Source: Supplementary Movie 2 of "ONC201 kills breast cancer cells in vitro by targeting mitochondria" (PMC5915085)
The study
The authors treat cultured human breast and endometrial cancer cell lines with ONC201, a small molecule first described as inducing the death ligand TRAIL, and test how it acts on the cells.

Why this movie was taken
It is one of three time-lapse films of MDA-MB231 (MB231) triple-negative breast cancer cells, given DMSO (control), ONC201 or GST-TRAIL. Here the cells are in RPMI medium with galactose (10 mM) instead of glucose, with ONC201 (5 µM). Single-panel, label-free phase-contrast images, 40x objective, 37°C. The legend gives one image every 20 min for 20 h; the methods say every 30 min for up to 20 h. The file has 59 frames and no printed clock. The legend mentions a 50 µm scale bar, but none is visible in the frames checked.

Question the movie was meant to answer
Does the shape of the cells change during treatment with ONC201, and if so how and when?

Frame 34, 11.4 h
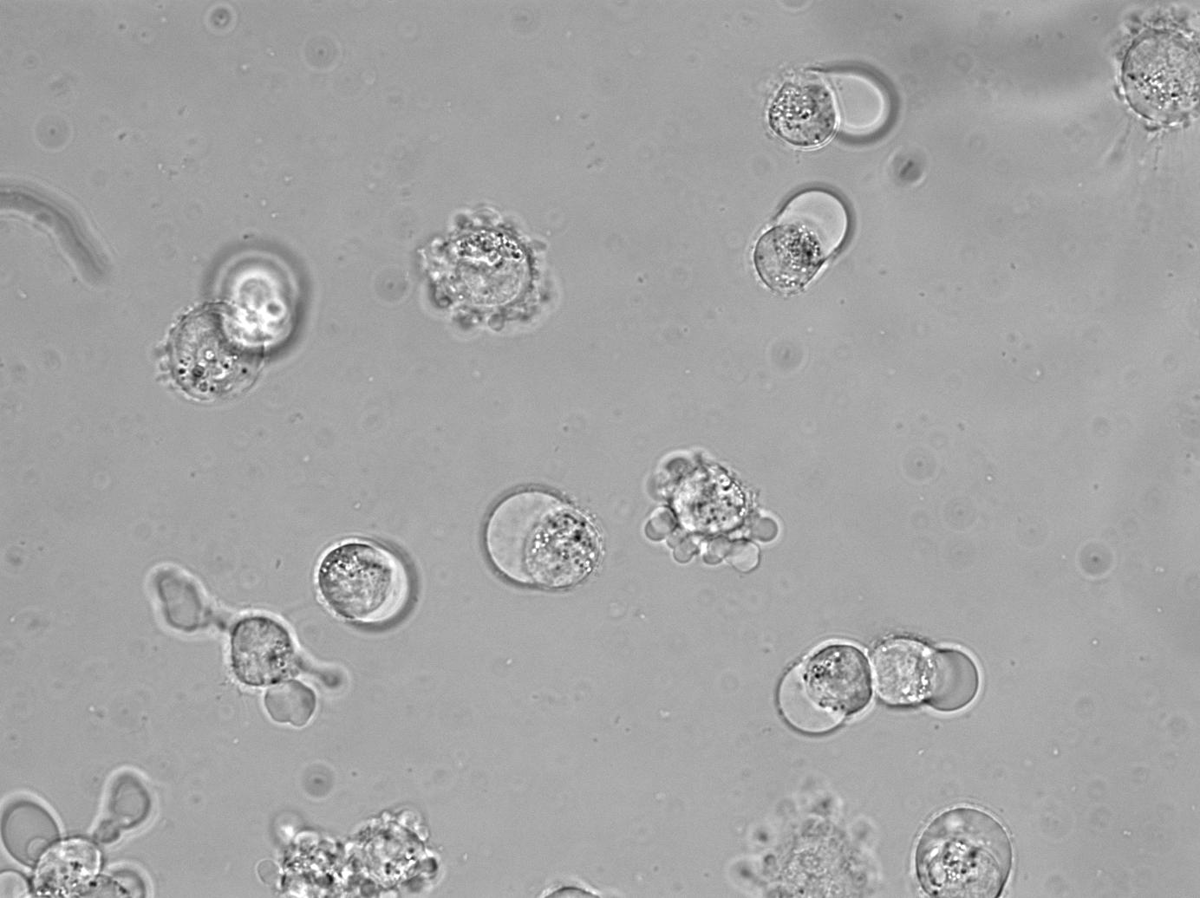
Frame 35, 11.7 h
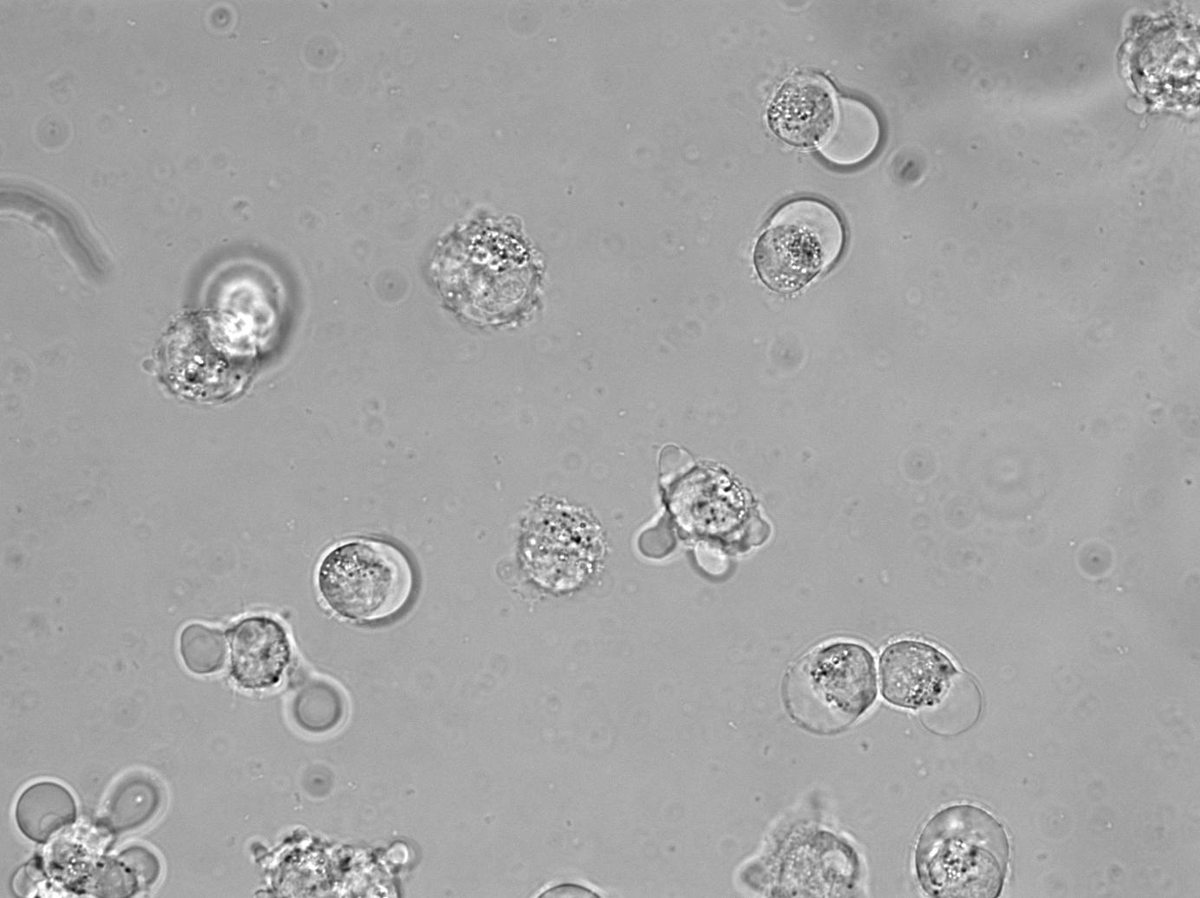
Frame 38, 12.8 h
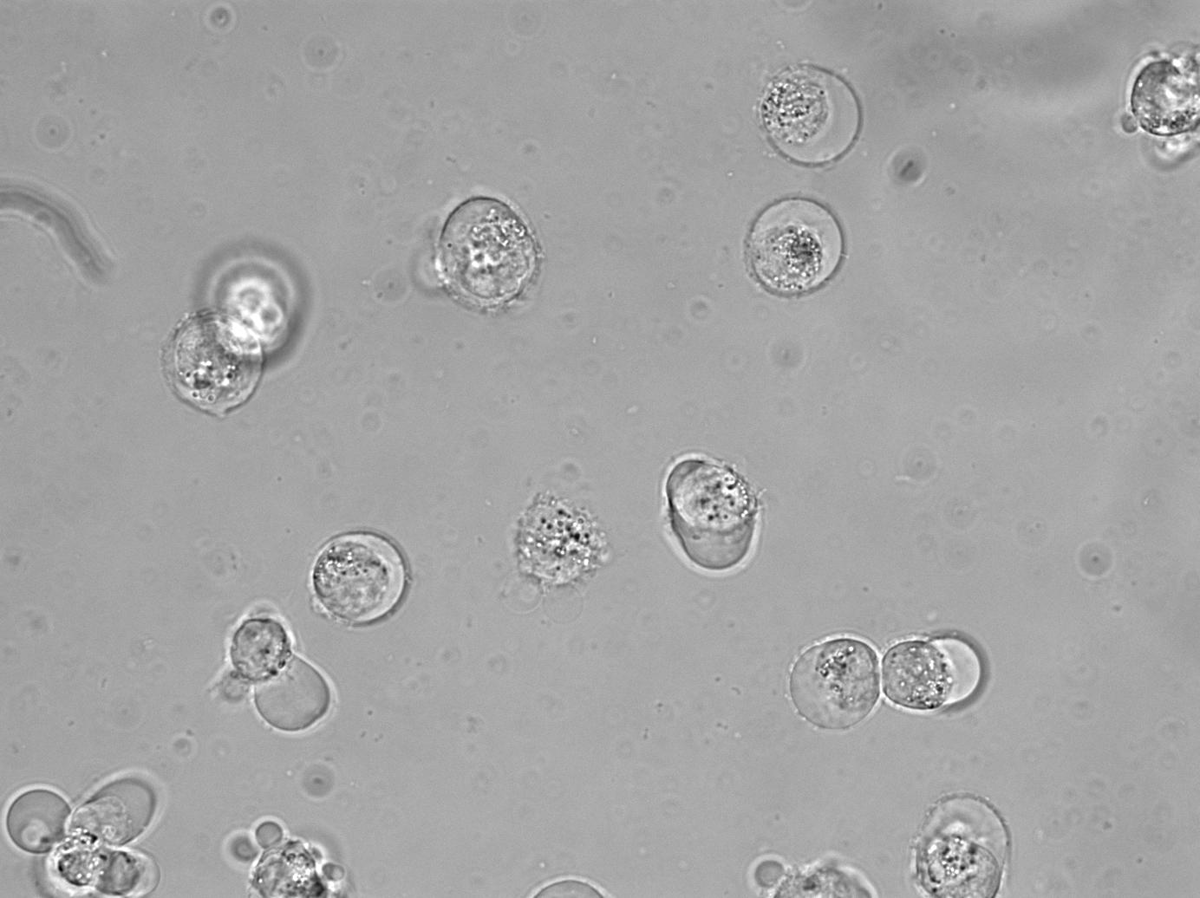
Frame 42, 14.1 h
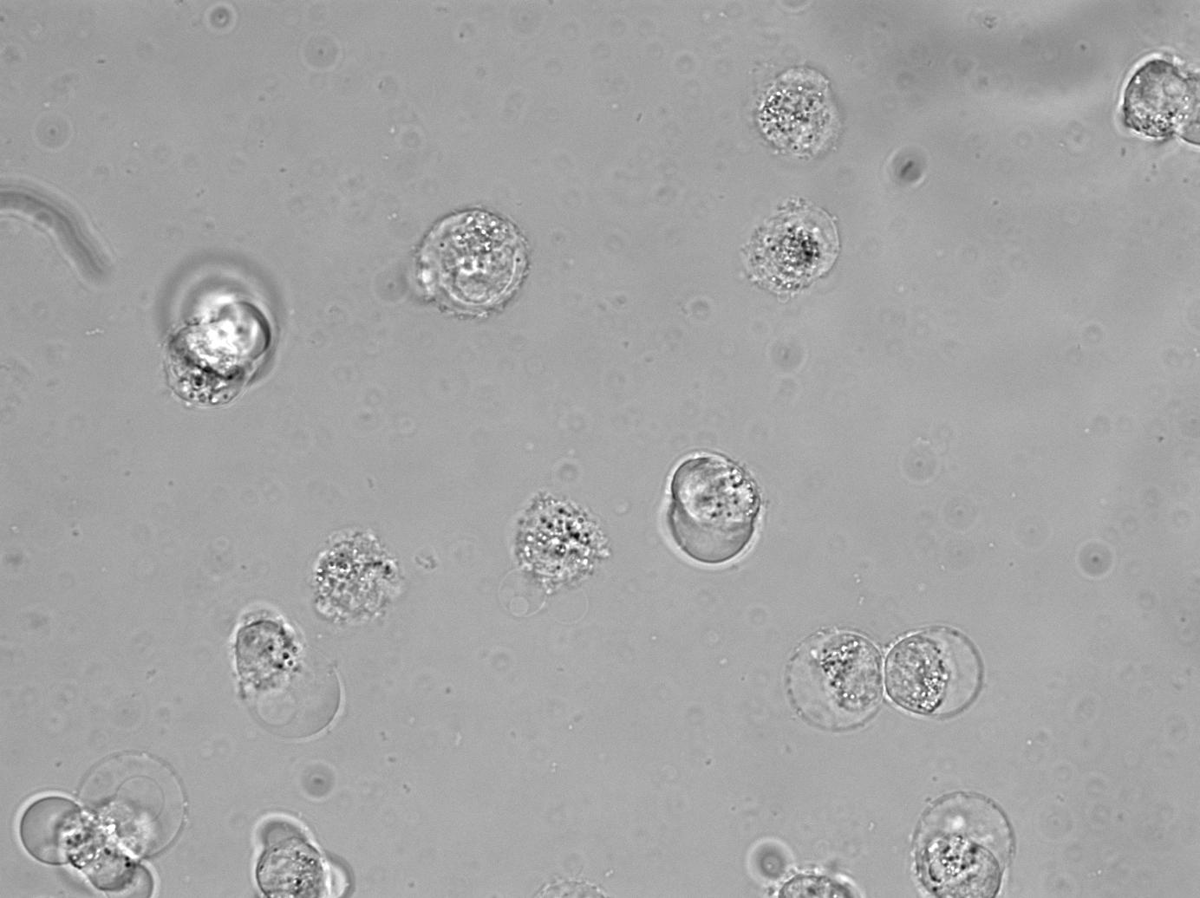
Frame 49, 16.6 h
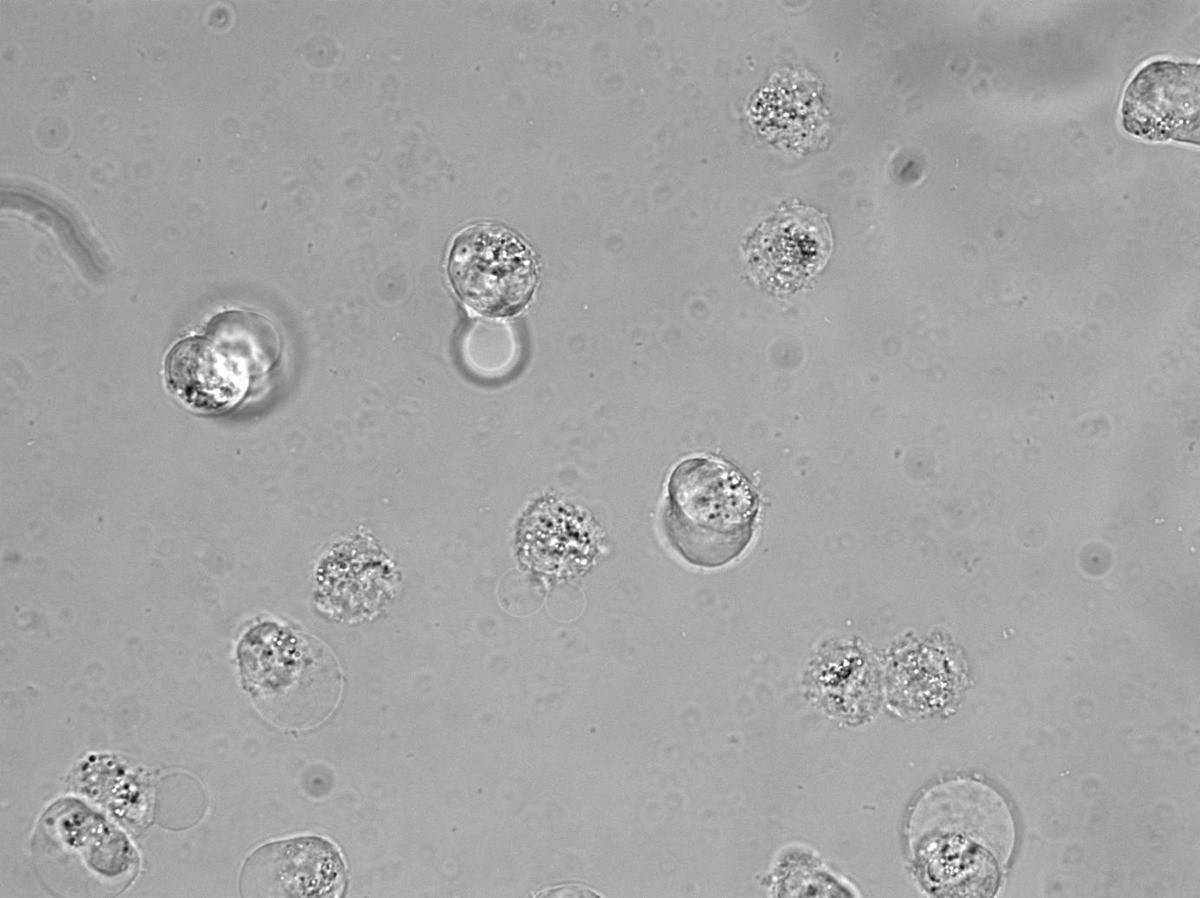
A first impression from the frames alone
A quiet, rounded dying cell resumes contraction hours later. Seen: this cell blebs at 11.4 h, is nearly smooth by 12.4 h and stays broadly rounded until about 14.8 h. A new bleb appears by 15.2 h, the cell is lobed by 15.9 h, and by 16.6 h it is compact with one large bulge on a narrow neck, with another bleb by 16.9 h. Most other cells go straight from blebbing to ballooning. Inference: there may be two contraction episodes, for example an early ATP- or calcium-related one and a later caspase-ROCK1 one, or a partial failed recovery of energy. Either argues against simple monotonic energy loss.

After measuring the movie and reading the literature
Dying cell pauses blebbing, then bulges; controls too
One drug-treated cancer cell stops bubbling for about three hours and then bulges again, but it keeps moving through the pause, and similar smooth intervals between bubbling bouts appear in one cell given another death signal and one cell given no drug.

What is missing comes first: no movie carries a sensor or inhibitor for energy, calcium, caspases or myosin, so no cause can be tested.

The first reader saw a dying cell fall quiet and then contract again. The shapes are real. The cell blebs at 11.4-11.7 h, is near-smooth and round from about 12 to 14.8 h, puts out a bleb at 15.2 h, becomes lobed, and carries a necked bulge at 16.6 h. No repeated frame, drift or focus change explains it.

The word 'quiet' is wrong. When successive frames are matched with free shift and rotation, they agree at 0.54 in the smooth interval, against 0.94 for the same cell after ballooning and 0.97 for three collapsed cells. The cell moves by up to about 16 pixels per frame and a peripheral crescent changes side. Only large blebs are absent. At one frame per 20 minutes, brief blebs cannot be counted.

Nor is the pattern special to this cell. Of 10 ONC201 cells followed from blebbing to ballooning, 2 pause for five or more frames, one for about two, and 7 show no clear pause. In the GST-TRAIL movie one cell blebs, is mostly smooth for over three hours, then blebs heavily. In the DMSO movie one cell alternates three times in about five hours, although it does not balloon before the film ends.

The simplest account is intermittent blebbing of a rounded living cell, ending in the ballooning the paper describes. That the cortex hides and releases stored surface is inference, in line with work on excess membrane in rounded cells; blebbing is also known to be survivable when stress is removed.

Two separately driven contractions, or a return of energy, cannot be excluded, but nothing here calls for them. Caspase inhibition does not rescue ONC201 killing in this line, which weakens a caspase-ROCK1 second phase without excluding it. The paper's ATP data are bulk, at 48-72 h. Steady energy loss remains compatible with on-off blebbing, so the first reader's argument against it fails.

The supplement's Movie 2 still shows this field with the focal cell smooth and round, which also settles the movie's identity; its DMSO still shows a blebbing cell. Neither is remarked on, and the passages read mention no pause. What is left is modest: in two cells the pause is longer than in the one DMSO cell, too few to claim a drug effect.

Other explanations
(1) Two separately driven contraction episodes, early ATP/calcium then late caspase-ROCK1: about 7%. Needs caspase and myosin readouts; none exist. For: two bouts; the TRAIL cell, dying by a caspase-dependent route, has an early and a late bout. Against: the source reports Z-VAD does not rescue ONC201 killing in this line (Figure 1A); the control cell has three bouts; the end is a balloon, not fragmentation. Population viability does not rule out caspase activity in one cell.
(2) Partial energy recovery: about 6%. Needs a single-cell ATP sensor. For: would give a pause. Against: motion never stopped. The paper's ATP data are bulk, at 48-72 h, and cannot test it.
(3) Passive osmotic bulging with no second contraction, for the whole event: about 5%. Plausible for the last step (49 on), where the bulge becomes a thin pale balloon. Against for 36-48: ongoing displacement and rearrangement.
(4) Drift, focus or repeated-frame artefact: under 2%.
The sequence does not argue against steady energy loss: a cell losing ATP steadily could bleb on and off until a threshold (inference).

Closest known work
Nearest opened: PMC4807848 (passages): rounded cells store excess surface in bleb-like protrusions and folds, citing the authors' work on periodically protruding rounded cells. Same: rounded cell with changing surface. Differs: trypsin-rounded CHO/3T3 cells, no drug, minutes-or-less time scale. Left as new: only an hours-long smooth interval before ballooning in 2 cells.
PMC10329692 (opened, passages): ethanol-stressed neuronal cells recover after marked blebbing once the stress is removed. Same: blebbing is not the point of no return. Differs: stressor washed out; no second bout in passages read.
PMC8087448 (not opened; abstract): ROCK1 cleavage is needed for forceful apoptotic contraction and blebbing; background to rival 1, not evidence here.
PMC4632591 (not opened; abstract): calls blebbing an oscillatory expansion and retraction.
PMC5915085 (source, opened): ballooning and rupture; no intermittent blebbing.

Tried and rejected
Texture-based outlines failed at frames 36, 37, 39 and after 52, so I relied on shift-and-rotation matching. Two comparison runs used wrong coordinates for the left cell ('dead cL' in a check, 'cL') and are discarded; the corrected run gave 0.97 after collapse. Results against or limiting my reading: plain background scored 0.48, so a low score means motion only where the disc holds structure; some pause steps score 0.72-0.73, as high as some later active steps; an intact ballooned cell scored 0.89, so lack of collapse alone does not explain 0.54; TRAIL and DMSO scores (both 0.32) used hand-interpolated centres on fast-moving cells, and the TRAIL disc may include its neighbour, so they should not be compared finely. The neighbour's motion in its pause was not measured because another cell overlies it. Mitotic rounding was dropped: a nuclear outline stays visible and blebbing retraction came first. The right-edge cell is cut by the frame and shows no clear pause; it is not in the count of 10.

